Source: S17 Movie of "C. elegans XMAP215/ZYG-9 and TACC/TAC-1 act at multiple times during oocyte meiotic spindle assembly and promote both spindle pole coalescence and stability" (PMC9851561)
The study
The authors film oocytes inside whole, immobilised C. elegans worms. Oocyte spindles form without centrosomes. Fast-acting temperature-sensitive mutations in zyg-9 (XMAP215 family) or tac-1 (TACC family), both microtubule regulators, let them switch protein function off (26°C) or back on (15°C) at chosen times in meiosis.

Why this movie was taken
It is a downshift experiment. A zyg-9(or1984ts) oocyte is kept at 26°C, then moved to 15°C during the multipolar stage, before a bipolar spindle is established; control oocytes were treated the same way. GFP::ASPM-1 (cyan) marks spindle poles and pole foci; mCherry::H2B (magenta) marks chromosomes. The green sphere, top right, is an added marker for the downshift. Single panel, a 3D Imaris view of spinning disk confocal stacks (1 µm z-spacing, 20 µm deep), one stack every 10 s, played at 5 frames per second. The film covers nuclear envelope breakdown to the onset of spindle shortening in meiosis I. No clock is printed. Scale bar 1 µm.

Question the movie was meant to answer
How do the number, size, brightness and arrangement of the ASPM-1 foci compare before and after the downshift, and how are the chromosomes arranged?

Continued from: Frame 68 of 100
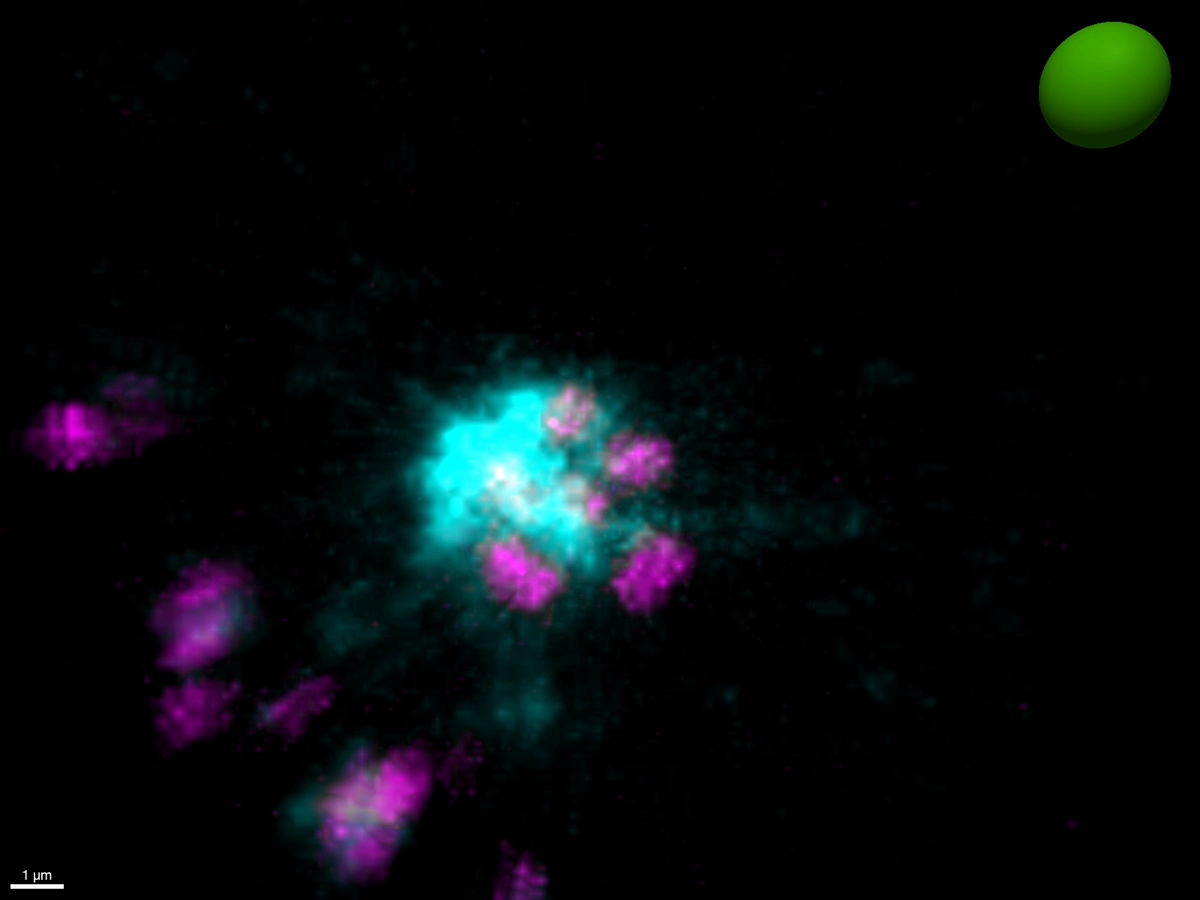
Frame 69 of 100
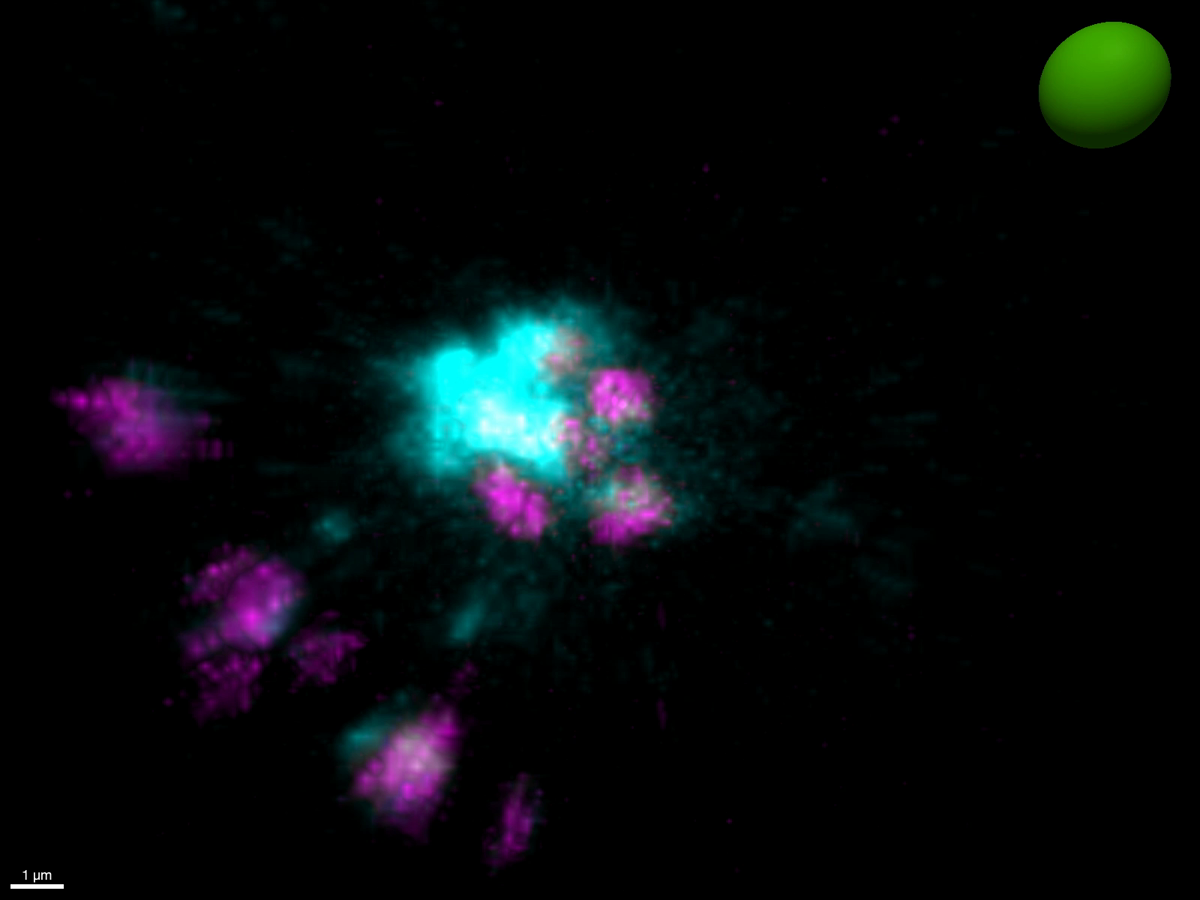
The oocyte still holds its ASPM-1 in one dominant mass beside the bivalents, so bipolarity has not visibly recovered over this 10 s. The mass is about 3 µm across and slightly more solid, with a shallow notch between two lobes on its outer side. The lobes could be pole foci that have not fully fused, or two poles overlapping in projection; one interval cannot tell.

The bivalents keep their loose grouping, about 4 µm across, without a plate. The mass and bivalents moved together by a little over 1 µm, while the distant H2B bodies moved in a different direction. This points to tissue movement or a tilt rather than motors rearranging the spindle. The enclosed bivalent is now hard to separate from ASPM-1, and the one beside the notched side is more veiled, whereas the central one sits closer to the mass's edge. Such mixed changes weaken the idea that minus ends are spreading steadily among the chromosomes.

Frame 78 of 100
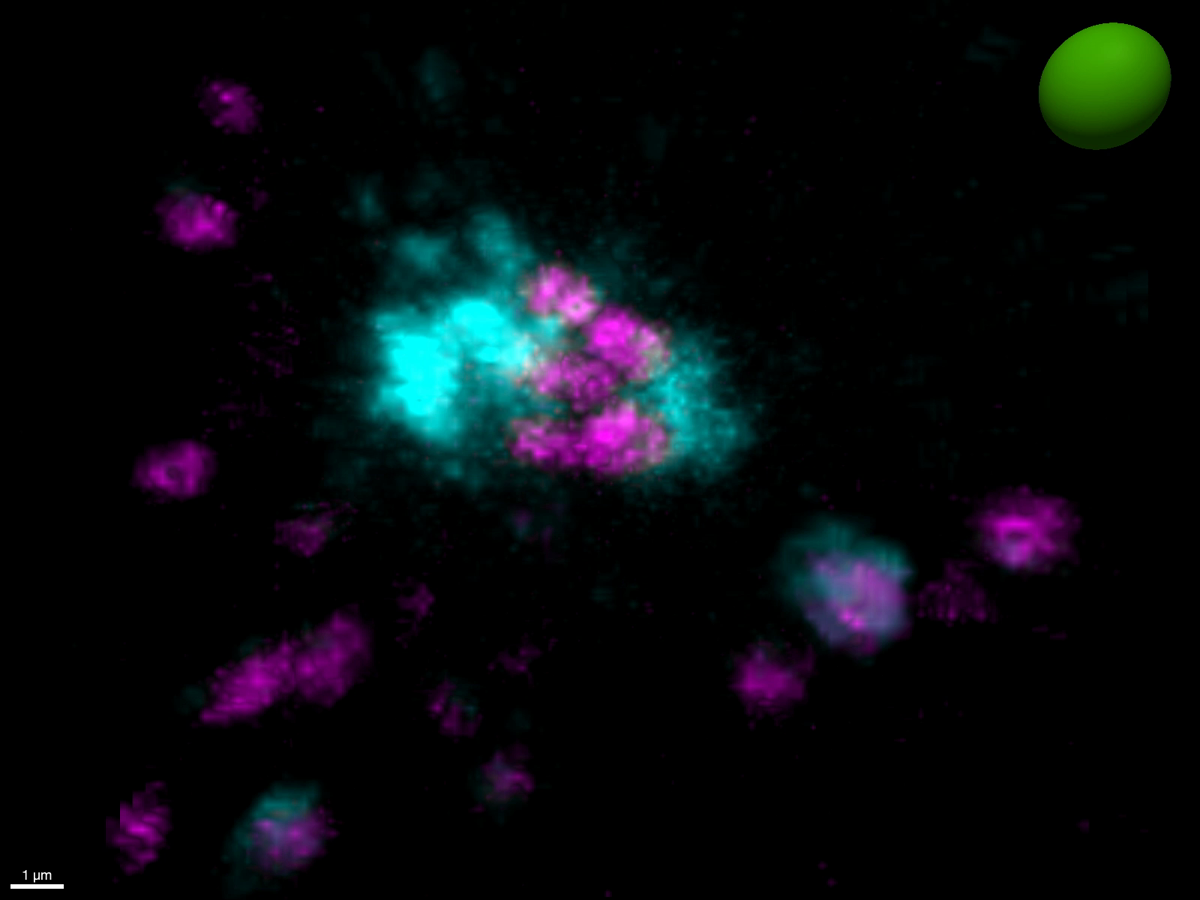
The oocyte again shows ASPM-1 on both sides of its bivalents, so the spindle has a rough, lopsided two-ended layout rather than a full collapse to one pole. A small focus appeared beside the outermost bivalent within about 20 s, dimmed to haze, then over the last 30 s or so grew into a broad patch about 5 µm from the main mass. Much of this probably reflects the spindle turning back toward side view, since the distant H2B bodies also rearranged widely. That weakens the earlier collapse idea, although regrowth of a second pole remains possible.

The dominant mass loosened over about 60 s, then resolved into two bright lobes with faint ASPM-1 patches beyond, so minus ends are still poorly gathered despite ZYG-9's presumed return.

The bivalents now form a loose band between the pole regions, about 4 µm by 3 µm. Opposing forces may be starting to align them, but they have not reached a tight plate.

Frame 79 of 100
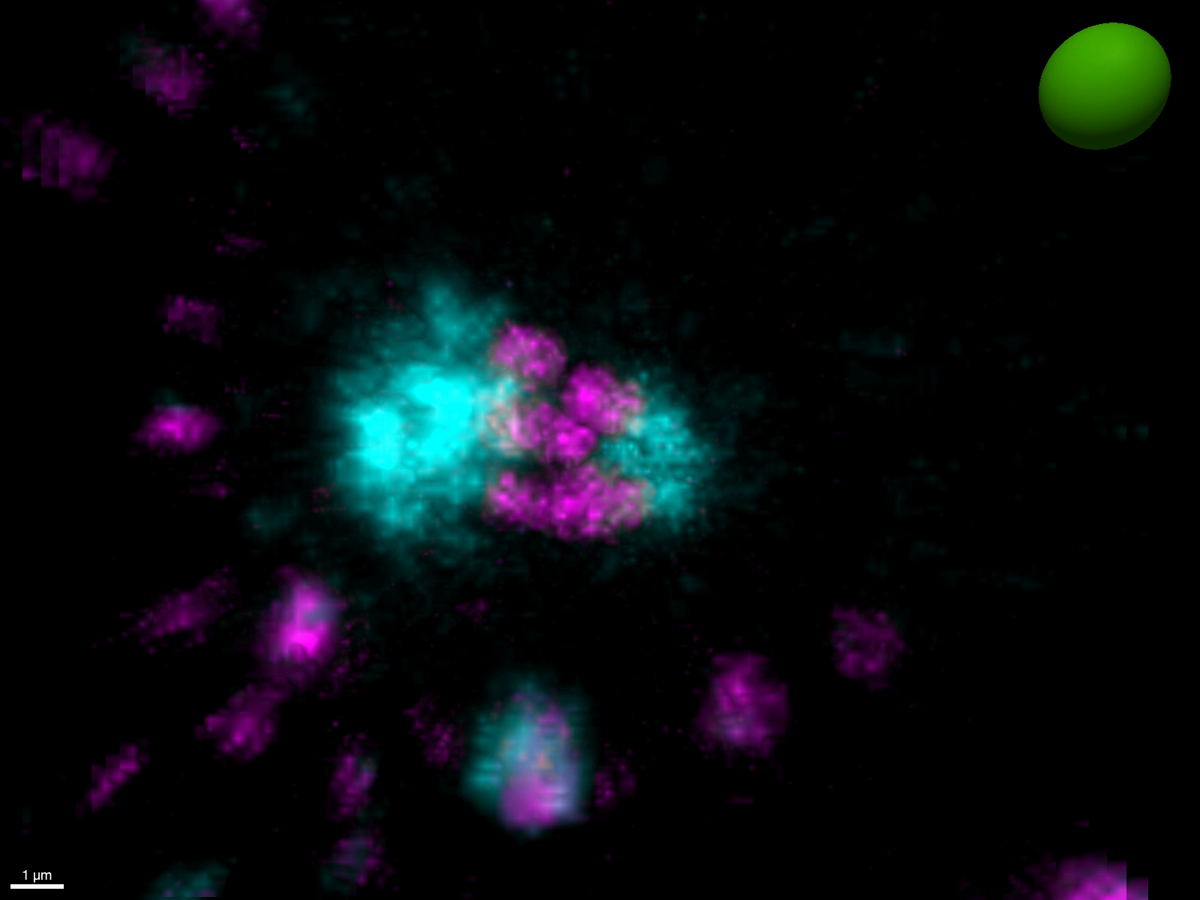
The oocyte keeps ASPM-1 on both sides of its bivalents, so the lopsided two-ended layout has held for another 10 s. The weaker patch still lies 4 to 5 µm from the main mass with much the same breadth and haze. It persists although the distant H2B bodies are rearranged widely again, which makes a chance overlap in projection less likely and favours a real, poorly focused second pole.

The dominant pole has become rounder and more diffuse. Its two bright lobes, about 1.4 µm apart as before, changed relative size: the outer one is now smaller and the inner one broader. Its minus ends are probably still loosely held rather than fused into one focus, though a tilt could redistribute brightness this way.

The bivalents keep their arrangement, about 4 µm across the axis and 3 µm along it. Two still seem to lie end to end along the axis, so there is no single plate. Presumed ZYG-9 return has not yet sharpened either pole.

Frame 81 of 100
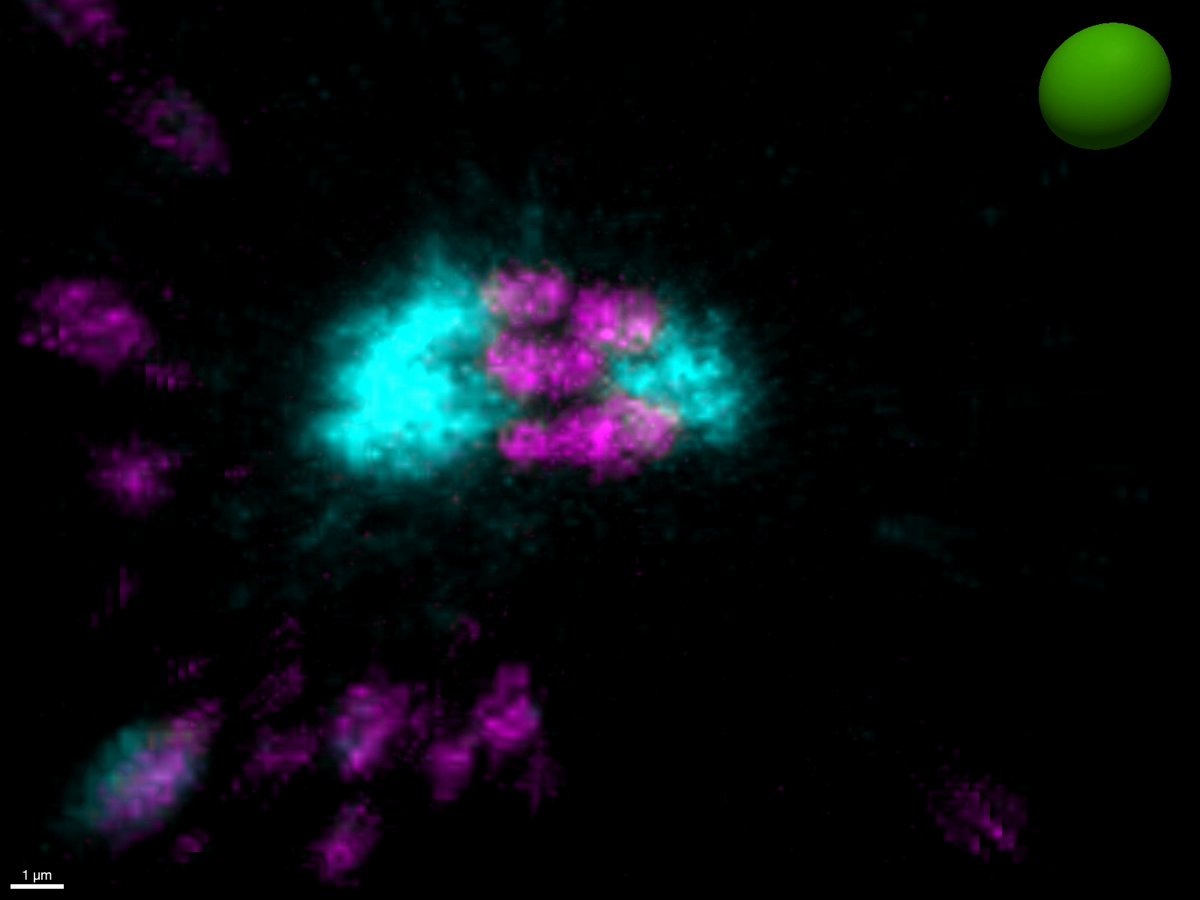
The oocyte is strengthening its two-ended layout, with both pole regions gaining ASPM-1 over about 20 s. The two lobes of the dominant pole merged within the first 10 s into one broad bright mass, which then became an oblique crescent facing the bivalents. The weaker pole brightened more steadily from haze into a denser, grainy patch that reaches between the bivalents on its side. Minus ends are probably still being gathered into both regions, but a crescent and a patch are not compact foci. Because the distant H2B bodies rearranged widely again, a turn toward side view could explain part of the brightening and the slightly larger separation, now a little over 5 µm.

The bivalents are easier to resolve, and the one veiled by the dominant pole now lies clear of it. One two-lobed bivalent lies lengthwise between the poles, as expected if its homologs are pulled oppositely, but the group still spans about 3.5 µm along the axis, without a single plate.

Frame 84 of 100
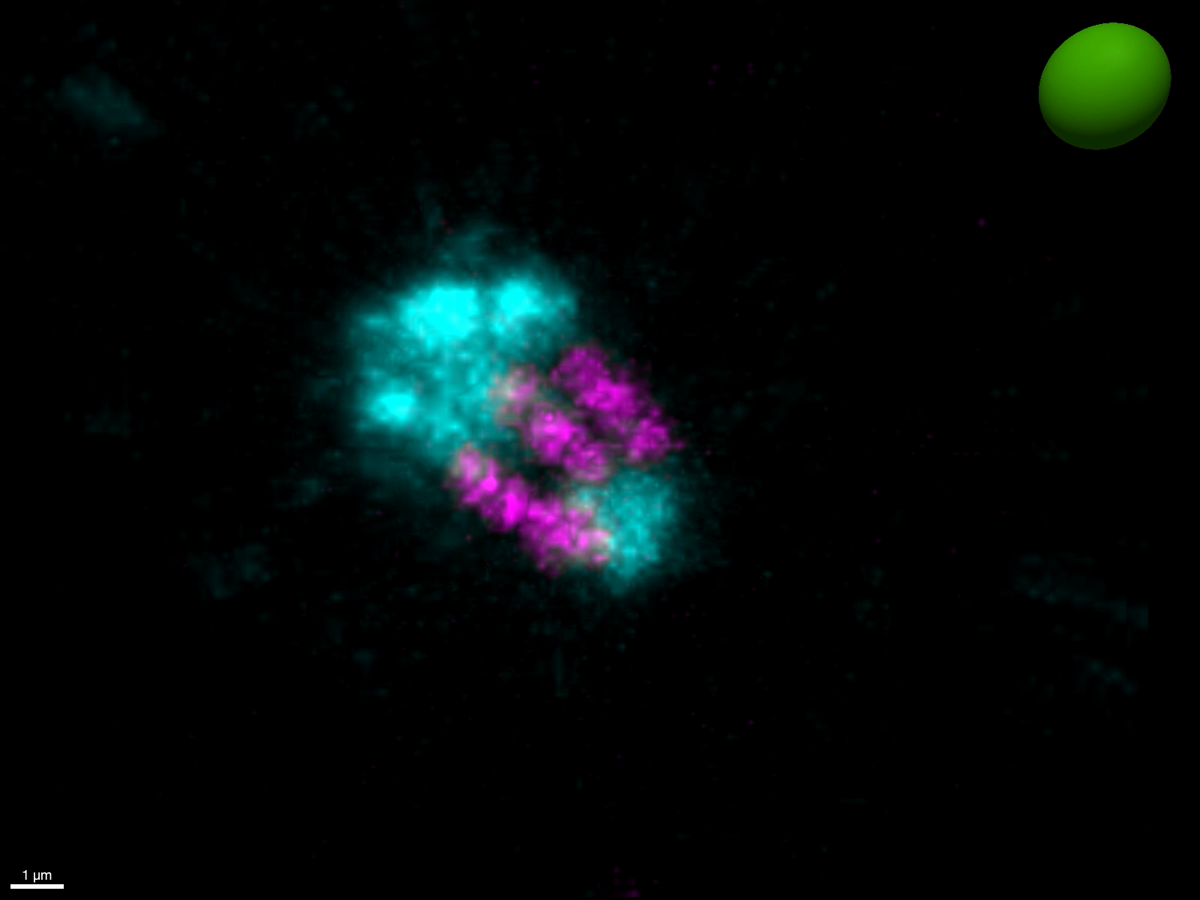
The oocyte keeps its lopsided two-ended spindle, but the dominant pole has resolved into several foci instead of compacting into one. ASPM-1 in this pole passed from a solid mass through an arch around a dimmer interior within about 20 s. It now forms two bright foci about 1.5 µm apart and a smaller third about 2 µm away, joined by diffuse signal. The lobe merger in the last note was therefore temporary or an effect of projection; several minus-end clusters probably persist in one loose pole. The weaker pole briefly stretched outward, then rounded into a dim patch about 2 µm wide.

The spindle axis swung by roughly 40° and the distant H2B bodies left the view, so a new viewing angle could explain part of this unmasking.

The bivalents look more elongated, in roughly parallel rows between the poles, as expected if homologs are becoming bioriented. One row still holds two end to end, so alignment with the axis has improved without a single plate.

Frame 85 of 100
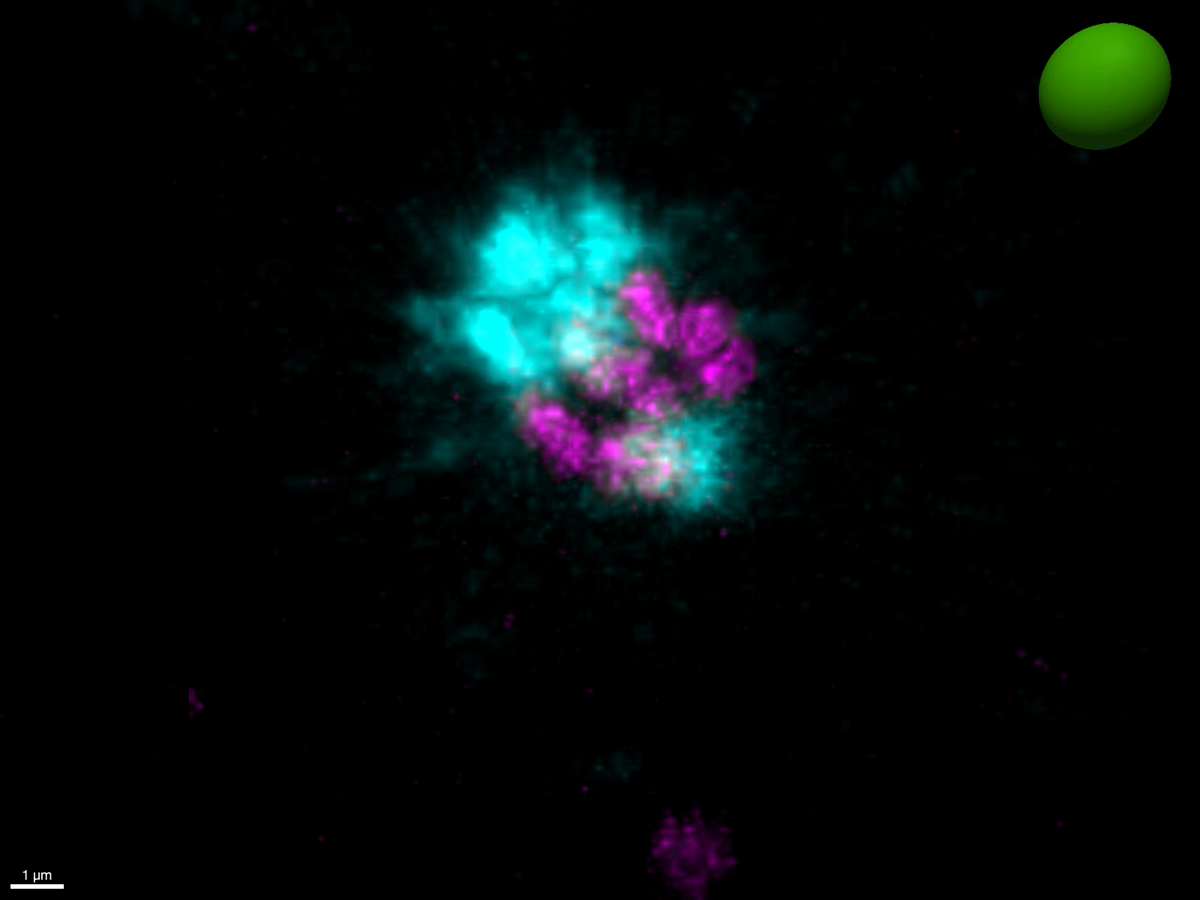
The oocyte still has a lopsided two-ended spindle, and its dominant pole remains split into several ASPM-1 foci instead of compacting over this 10 s. All three foci persist, which supports real separate minus-end clusters over a one-frame projection effect. The smallest has become larger, brighter and elongated, and lies about 1.6 µm from the brightest instead of 2 µm, still divided from it by a dim cleft. Motors may be drawing them together, but one interval cannot show a trend. A further bright spot overlaps the innermost bivalent end, either a fourth cluster or ASPM-1 in front of or behind chromatin.

The weaker pole stays a hazy patch, now overlapping its neighbouring bivalent more.

The continuous row on one side has opened into two bodies, one two-lobed, so the parallel rows of the last note were partly a matter of viewing angle. The spindle shifted by almost 2 µm and a distant H2B body reappeared, consistent with movement or tilt. There is still no plate.

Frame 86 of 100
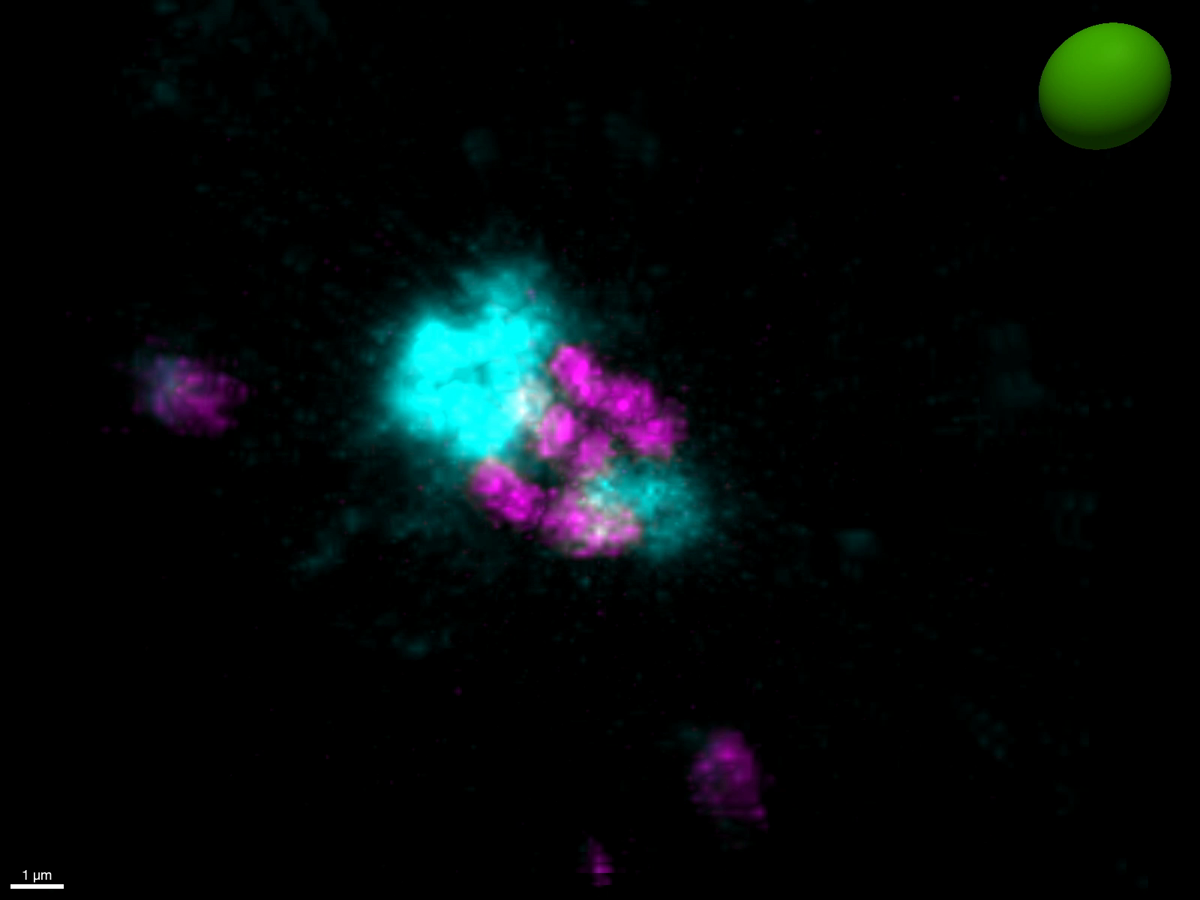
The oocyte's dominant pole has drawn its separate ASPM-1 foci into one bright mass about 3 µm across, with only a small dim gap left inside. More of the pole reaches display saturation, yet its summed signal does not rise, so this looks like ASPM-1 packing closer together rather than more of it arriving. Motors may have pulled the minus-end clusters together, but this pole has already gone from solid to split within about 30 s, so lasting fusion is not shown. The spindle also shifted more than 1 µm, its axis swung by roughly 12° and distant H2B bodies reappeared. A new tilt could therefore stack the clusters, and saturation could hide the clefts between them.

The weaker pole stays an unfocused haze, slightly dimmer. The poles lie about 4 µm apart, barely changed over this interval and a little less than the 4.4 µm of 20 s ago, too small a narrowing to call spindle shortening.

The bivalents on one side line up end to end again, supporting the view that their opening was largely a matter of angle. The inner bivalent now shows two lobes along the axis, consistent with biorientation, but there is still no plate.

